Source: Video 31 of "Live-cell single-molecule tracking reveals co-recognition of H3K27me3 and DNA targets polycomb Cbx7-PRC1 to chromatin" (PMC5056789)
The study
The authors fuse HaloTag to Cbx proteins, express them stably in living mouse embryonic stem cells, label them sparsely with a fluorescent dye and track single molecules to ask how these proteins reach chromatin. Cbx7 is a subunit of the Polycomb repressive complex PRC1.

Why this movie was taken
It belongs to a set testing whether other PRC1 subunits affect Cbx7. The cells lack both Bmi1 and Mel18, two related subunits of the Cbx-containing PRC1 complexes, and carry HaloTag-Cbx7 at basal expression (no doxycycline). Each spot is meant to be a HaloTag-Cbx7 molecule labelled with the dye JF549, displayed in green; no other marker is shown. Single panel, inclined (HILO) illumination, 30 ms per frame without dark intervals, 500 frames, printed clock 0 to 14,970 ms. Scale bar 2 µm. The nucleus is not outlined. This is the fast 'fractional' recording, used to sort molecules by how far they move between frames.

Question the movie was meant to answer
How do individual Cbx7 molecules move in nuclei lacking Bmi1 and Mel18, and what share stays in place or diffuses?

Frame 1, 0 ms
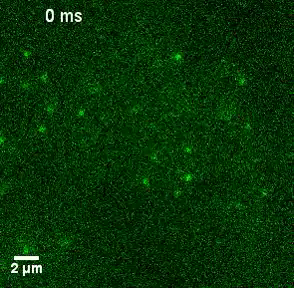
Cbx7 is a Polycomb protein that helps bring the repressive complex PRC1 to chromatin. From other work, its chromodomain binds H3K27me3, the mark deposited by PRC2, and also contacts nucleic acid, while its C-terminal box binds Ring1a or Ring1b. Ring1 in turn pairs with Bmi1 or Mel18 in the Cbx-containing complexes, which organise higher-order chromatin structure in stem cells, although variant PRC1 complexes seem to do most of the gene silencing there (PMC6561741). These cells lack both Bmi1 and Mel18, so the experiment asks whether Cbx7 still docks on chromatin when its complex cannot assemble normally. A docked molecule should only jiggle with the chromatin fibre, whereas a free one should wander between 30 ms frames or leave the thin illuminated layer.

At the start, roughly twenty HaloTag-Cbx7 molecules are detectable, in one group at the left and another through the centre and right, probably in neighbouring nuclei. Several are compact and bright, including the pair low in the central group, as expected for molecules that barely moved during the exposure. Others are faint or smeared, like the broad haze in the right part of that group; these may be diffusing, though defocus would look similar. One frame cannot separate bound from mobile molecules; persistence in place will be the test.

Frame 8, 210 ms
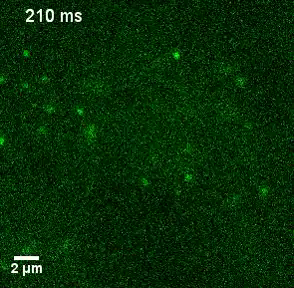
Many Cbx7 molecules hold their places for the whole 210 ms, so chromatin docking appears to persist in these nuclei without Bmi1 and Mel18. The bright molecule at the top of the central group shifts by about 0.25 µm, and most of the left group and the bright pair low in the centre stay even more closely fixed, typically moving only 0.05-0.1 µm from frame to frame. A freely diffusing nuclear protein of this size would typically cover a micrometre or more in that time, so these molecules are probably riding on chromatin. H3K27me3 or nucleic-acid contacts could hold them, but the frames cannot say which.

Other molecules look mobile: a blurred one appears mid-nucleus around 120 ms and is lost within two frames, while a broad patch gathers beside the left group by 210 ms, perhaps a molecule slowing or entering focus. Two molecules above the low pair stay put through 180 ms and are weak in the 210 ms frame; a dip in one frame is too short to count as unbinding or bleaching. The fixed molecules are also the easiest to see, so this view overstates the bound share.

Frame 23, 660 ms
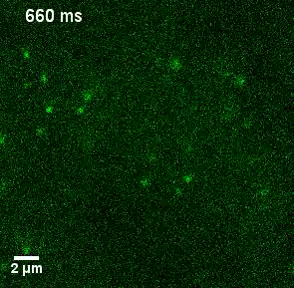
Many Cbx7 molecules remain docked without Bmi1 and Mel18: the low central pair and much of the left group stay within about 0.1-0.2 µm of their starting places across another 450 ms. The two molecules above the low pair are bright again at 240 ms in the same places, so their dip was brief blinking or defocus. The upper one then holds until 600 ms and fades from 630 ms; the lower one stays weak and intermittent.

Docking is not uniform. The top central molecule stays within about 0.3 µm until 510 ms, then shifts by roughly 0.35 µm in a single frame and looks broader and lower by 660 ms, while its neighbours hold still, so whole-nucleus drift is unlikely. It may be loosening its hold, riding a mobile stretch of chromatin or leaving focus, though a second molecule could have replaced it.

Beside the left group, the broad patch disperses by 300 ms and so never settled. A compact signal nearby at 390-420 ms blurs by 510 ms, and one about 0.8 µm away appears by 570 ms and moves only about 0.1 µm per frame to 660 ms, possibly a brief capture, though I cannot link them as one molecule.

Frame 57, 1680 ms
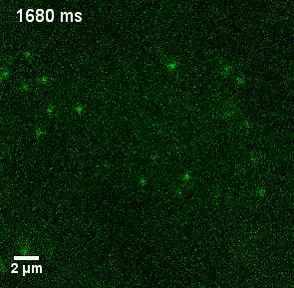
A subset of Cbx7 molecules now stays docked for well over a second without Bmi1 and Mel18. Five or six in the left group and two bright ones low in the central group remain within about 0.2 µm of their 660 ms positions, whereas free molecules would probably have crossed much of the nucleus. Some binding therefore does not need a complete Cbx-PRC1 complex.

The top central molecule spreads into haze by 840 ms but stays in that neighbourhood, then is suddenly compact again at 1680 ms, about 0.4 µm from its 660 ms place. The total light from it hardly falls while it is hazy, so a bound molecule out of focus, or one jiggling within about a micrometre, fits better than release, though a replacement is possible. Other stationary hazes may likewise be defocused bound molecules.

Beside the left group, Cbx7 seems to search and then catch. A molecule moves 0.1-0.8 µm per frame within less than a micrometre until 960 ms, is missed for two frames, reappears at 1050 ms and moves about 0.5 µm per frame until, from 1110 to 1440 ms, it sits nearly still, moving only about 0.05 µm per frame like the docked ones. It is gone by 1470 ms, a hold of about a third of a second. The molecule at the left edge is lost by about 1300 ms, by bleaching or departure.

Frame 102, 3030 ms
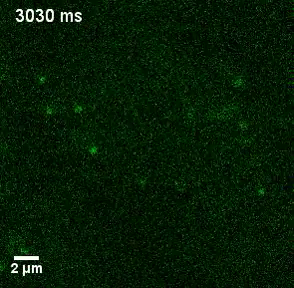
A Cbx7 molecule now seems to hop between two resting places beside the left group, without Bmi1 or Mel18. It holds the first from about 2220 to 2550 ms, faint and then bright, is blurred and displaced from 2580 to 2640 ms, and is compact and nearly fixed about 0.8 µm away from 2670 to 3030 ms. In both places it moves less than 0.1 µm in a typical frame. That sequence suggests a short contact, release and recapture on nearby chromatin within about 0.1 s, although a different molecule arriving could look similar.

Three molecules in the left group hold within about 0.2 µm throughout, as do the left member of the low central pair and one at the lower right, so some binding lasts for seconds. Others go dark: the right member of the pair after 1980 ms, the top central molecule after it blurs again and fades beyond about 2200 ms, and two in the left group between 2940 and 3000 ms. Apart from the top central one, none moves away first; each is lost in place within about a frame, which fits bleaching under continuous light, although release into fast diffusion would look the same. The falling count therefore does not show that Cbx7 is leaving chromatin.

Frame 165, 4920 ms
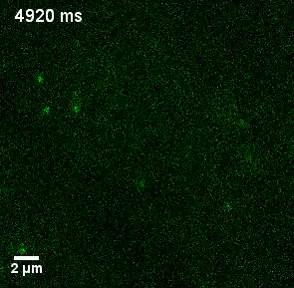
A core of Cbx7 molecules stays docked for nearly five seconds without Bmi1 and Mel18, so some chromatin contacts last much longer than the brief visits nearby. The three left-group molecules, the dim one low in the centre, the one in the bottom-left corner and one at the right all remain. Those in the left group, low centre and right shift by about 0.15-0.25 µm in broadly the same direction, most likely sample drift, so their own motion is even smaller.

The molecule that hopped beside the left group is lost at about 3150 ms, half a second after settling: a short-lived contact or bleaching. One molecule appears low on the right by 3960 ms and holds to 4920 ms, about a second. Another arrives at about 4410 ms close to a left-group molecule and keeps moving, typically 0.2-0.3 µm per frame, yet stays within roughly a micrometre for half a second. That is too mobile for docked Cbx7 and too slow for free protein, so it may be making very short contacts or moving within a confined space. The long-held lower-right molecule vanishes after about 4650 ms, through bleaching or release.

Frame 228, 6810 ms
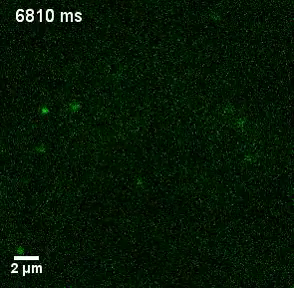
Cbx7 keeps showing both stable docking and slow local wandering without Bmi1 and Mel18. Two of the three long-held left-group molecules, the dim low central one and the bottom-left one remain within about 0.2 µm, extending their binding to nearly seven seconds. The third, uppermost in the left group, is lost at about 5370 ms, through release or bleaching. Its right-hand neighbour turns hazy at 5880 ms but is compact in place by 6180 ms, consistent with a bound molecule briefly leaving focus.

The mobile molecule beside the left group fades at about 5010 ms. One is seen about a micrometre farther off at 5190 ms and works back to the same spot by 5430 ms, moving some 0.4 µm per frame; it may be the same molecule still exploring that neighbourhood. A likelier capture appears below the group by 5910 ms and stays within about 0.1 µm until 6810 ms. A separate visitor above and right of the group is in view from about 6540 to 6750 ms, shifting within about half a micrometre and never fixing.

At the right, two molecules hold for most of the interval, while the late arrival low on that side blurs at 6180 ms and then fades, after probably more than two seconds in place.

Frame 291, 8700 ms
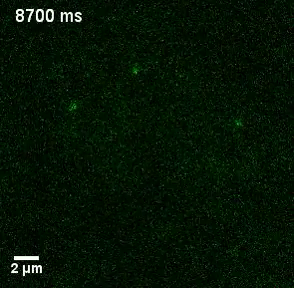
Cbx7 is still being caught on chromatin late in the recording without Bmi1 and Mel18. A new molecule appears compact in the upper centre at 7650 ms, shifts about 0.4 µm by the next frame and then stays within about 0.15 µm until 8700 ms, roughly a second. No longer approach is seen, so a bound molecule coming into focus or leaving a dark state is also possible. The probable capture below the left group lasts until 8490 ms, over two and a half seconds in all. The wandering visitor above the left group is seen again from 6840 to 7050 ms, still shifting within about 0.6 µm, and then goes.

Longer binding also continues: the right-hand member of the left group and one molecule at the right move only about 0.2 µm. The dim low central molecule goes dark from 6990 to 7170 ms and returns in exactly the same place, so that gap was probably blinking. It then holds until about 8610 ms and fades, an apparent stay of 8.6 seconds.

The bright left member of the group vanishes abruptly at about 7980 ms, and the bottom-left one after 7140 ms. Bleaching or rapid unbinding fits both, so these losses do not measure how long Cbx7 stays bound.

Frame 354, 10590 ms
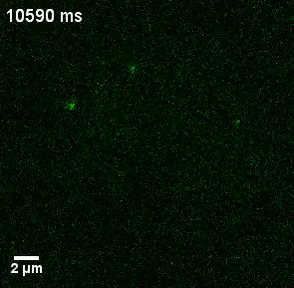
Cbx7 can apparently remain docked for about ten seconds without Bmi1 and Mel18. The right-hand left-group molecule, present since the start, shifts only about 0.2 µm here and sharpens after 9330 ms, so its earlier haziness was probably defocus. The molecule at the right shifts by about 0.1 µm while its signal weakens and starts to flicker. The upper central one dims near 9330 ms but recovers in place, extending its stay to nearly three seconds; its shift of about 0.2 µm matches that of the left-group molecule, so most of it is shared drift.

The clearest search so far unfolds below them. From about 9090 ms a molecule low on the right moves roughly 0.4 µm per frame, reaching a place about 3 µm below the right-hand molecule at 9330 ms. A molecule is then followed leftward across 3-4 µm to the low centre by 9660 ms, where it roams within about 1.5 µm until 9930 ms and is glimpsed on and off to 10410 ms. It never settles like the docked ones. This is probably one Cbx7 molecule diffusing slowly, at something like 1-2 µm²/s, though gaps mean two could be involved.

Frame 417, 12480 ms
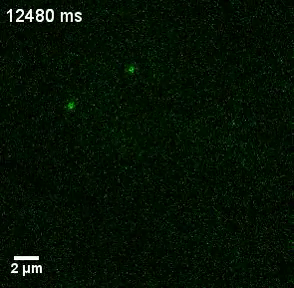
Cbx7 can apparently hold chromatin for over twelve seconds without Bmi1 and Mel18: the left-group molecule shifts by only about 0.1 µm in this interval and stays compact. The upper central molecule also shifts by less than 0.1 µm and brightens after 10590 ms, extending its stay to almost five seconds. That steadiness makes its earlier dimming more likely defocus or blinking than repeated release and rebinding. Both durations are lower limits, since neither molecule has yet been lost.

The molecule at the right flickers until about 11010 ms, then shines strongly in the same place, weakens from about 11300 ms and is gone at 11550 ms. If it is one molecule throughout, it held for 11.5 seconds; its loss in place could be bleaching or release.

Another Cbx7 molecule is mobile: low in the centre it appears at 10920 ms and moves about 0.7 µm per frame, first away from the upper central molecule and then back towards it, roaming over about 2.7 µm before blurring out after 11340 ms. It stays sharp enough to follow yet never docks, so it was probably diffusing slowly. With bleaching thinning the labelled pool, these few survivors cannot give the bound share.

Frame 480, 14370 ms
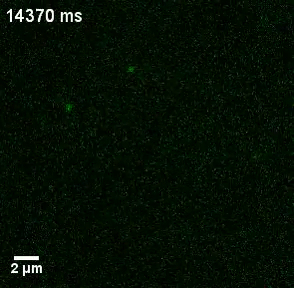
Cbx7 can apparently stay docked for more than fourteen seconds without Bmi1 and Mel18: the left-group molecule, probably present since the start, is still compact. It stays almost fixed until 13740 ms, then shifts about 0.15-0.2 µm by 14370 ms and dims. The upper central molecule barely moves over the same time, so drift of the whole sample is unlikely; local chromatin motion, or movement of one nucleus if these are separate nuclei, fits better than free diffusion.

The upper central molecule drops to roughly two-fifths of its brightness at about 13700 ms and stays dim in place, with only a few brighter frames from 14250 ms, extending its apparent stay to over six and a half seconds. Its unchanged position fits a bound molecule shifting in depth or a partly dark dye better than release and recapture; a second labelled molecule bleaching at the same spot is also possible.

No new molecule clearly docks; the faint patches low in the centre and at the right are too weak to classify. Bleaching has probably exhausted most of the labelled pool, so these two survivors show that long binding is possible, not how common it is.

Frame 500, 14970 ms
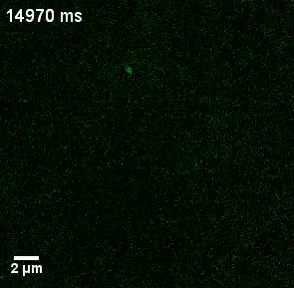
The longest-held Cbx7 molecule is finally lost, about 14.6 seconds after the start if it is the same molecule throughout. This left-group molecule stays fixed through 14580 ms and is gone from the next frame, 14610 ms, to the end without first moving away. Abrupt loss in place suits bleaching, though release followed by fast diffusion would look the same, so its residence is a lower limit.

The upper central molecule stays dim from 14460 to 14940 ms and is bright and compact again in the last frame, at 14970 ms, all within about 0.15 µm, an apparent stay of over seven seconds. Recovery at one site still favours a bound molecule moving through focus or blinking.

Overall, some Cbx7 can apparently dock for seconds without Bmi1 and Mel18, alongside slowly wandering molecules and briefer visitors. Whether less Cbx7 binds than in normal cells needs displacement statistics from many nuclei and a matched control, because fast molecules are under-seen here and bleaching thins the labelled pool.

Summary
Cbx7 probably searches the nucleus by diffusion and pauses where it finds a chromatin contact. From other work, its chromodomain can bind H3K27me3 and nucleic acids, so it has possible footholds even when loss of Bmi1 and Mel18 disrupts its usual complex. About twenty labelled molecules were visible at 0 ms, and many were still near their starting places at 1680 ms, moving only about 0.06 µm per frame, as expected for chromatin-bound protein. A second class wandered more slowly than free protein should, some 0.2-0.7 µm per frame, most clearly at 4410-5010, 9090-9930 and 10920-11340 ms. Possible captures began at about 1110, 2670, 5910 and 7650 ms; the first two followed visible movement. By 6810 ms about seven docked molecules remained, by 10590 ms three, and at 14970 ms one. The longest-held was lost in place at about 14.6 s.

Molecules far apart moved about 0.8 µm in the same direction by 10590 ms. Slow drift of the sample or cells therefore explains much of their displacement. The diffuse signal fell by nearly three quarters, so bleaching probably drove much of the loss.

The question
The movie answers partly. Some Cbx7 molecules stay nearly fixed, apart from shared drift, for seconds without Bmi1 and Mel18 (0, 1680, 6810 and 10590 ms). Two, in the left group and at the right, probably lasted 14.6 and 11.5 s. Binding thus does not strictly require either subunit. In normal stem cells about 40% of HaloTag-Cbx7 was bound, 40% in confined diffusion and 20% free (PMC5970213), while another study found only 18% of Cbx7 bound (PMC7873255). The fixed, slowly wandering and blurred molecules here could be those classes, but their shares cannot be read from one movie: fast molecules blur or escape the illuminated layer and long-held ones dominate any count. In the study's example recordings, moves above 0.25 µm between frames made up about 2% of tracked steps here and for histone H2A, against 15-17% for normal-cell Cbx7 and free HaloTag-NLS. That gives no sign of lost docking, but with one recording each it cannot show a difference. Displacement fitting across many nuclei is needed.

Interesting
1. Neighbouring bound molecules also moved relative to each other. The two long-held left-group molecules changed their relative position by roughly 0.5 µm between 0 and 6810 ms, which shared drift cannot explain. Locally mobile chromatin is plausible, but nuclear rotation or replacement by another molecule is possible. Confidence is moderate to low. Co-imaging a tagged genomic locus or labelled histone H2B would test it.

2. The upper central molecule dimmed near 9330 ms and recovered, then fell to about two-fifths of its brightness from 13700 ms, with brief recoveries up to 14970 ms, always in place. Its chromatin may move in depth, the dye may blink, or a second dye may have bleached; repeated binding at one site is less likely. I am fairly sure of the brightness change, unsure of its cause. Three-dimensional tracking, with fixed cells as a blinking control, would separate these.

3. Slowly moving molecules kept within about a micrometre or so beside the left group, at 390-1440 ms and again at 4410-5460 ms, and one was held there for a third of a second. This could mark a Cbx7-rich neighbourhood that traps or slows Cbx7, or be chance. Confidence is low. Mapping many such paths against H3K27me3, and repeating with a chromodomain mutant, would test it.

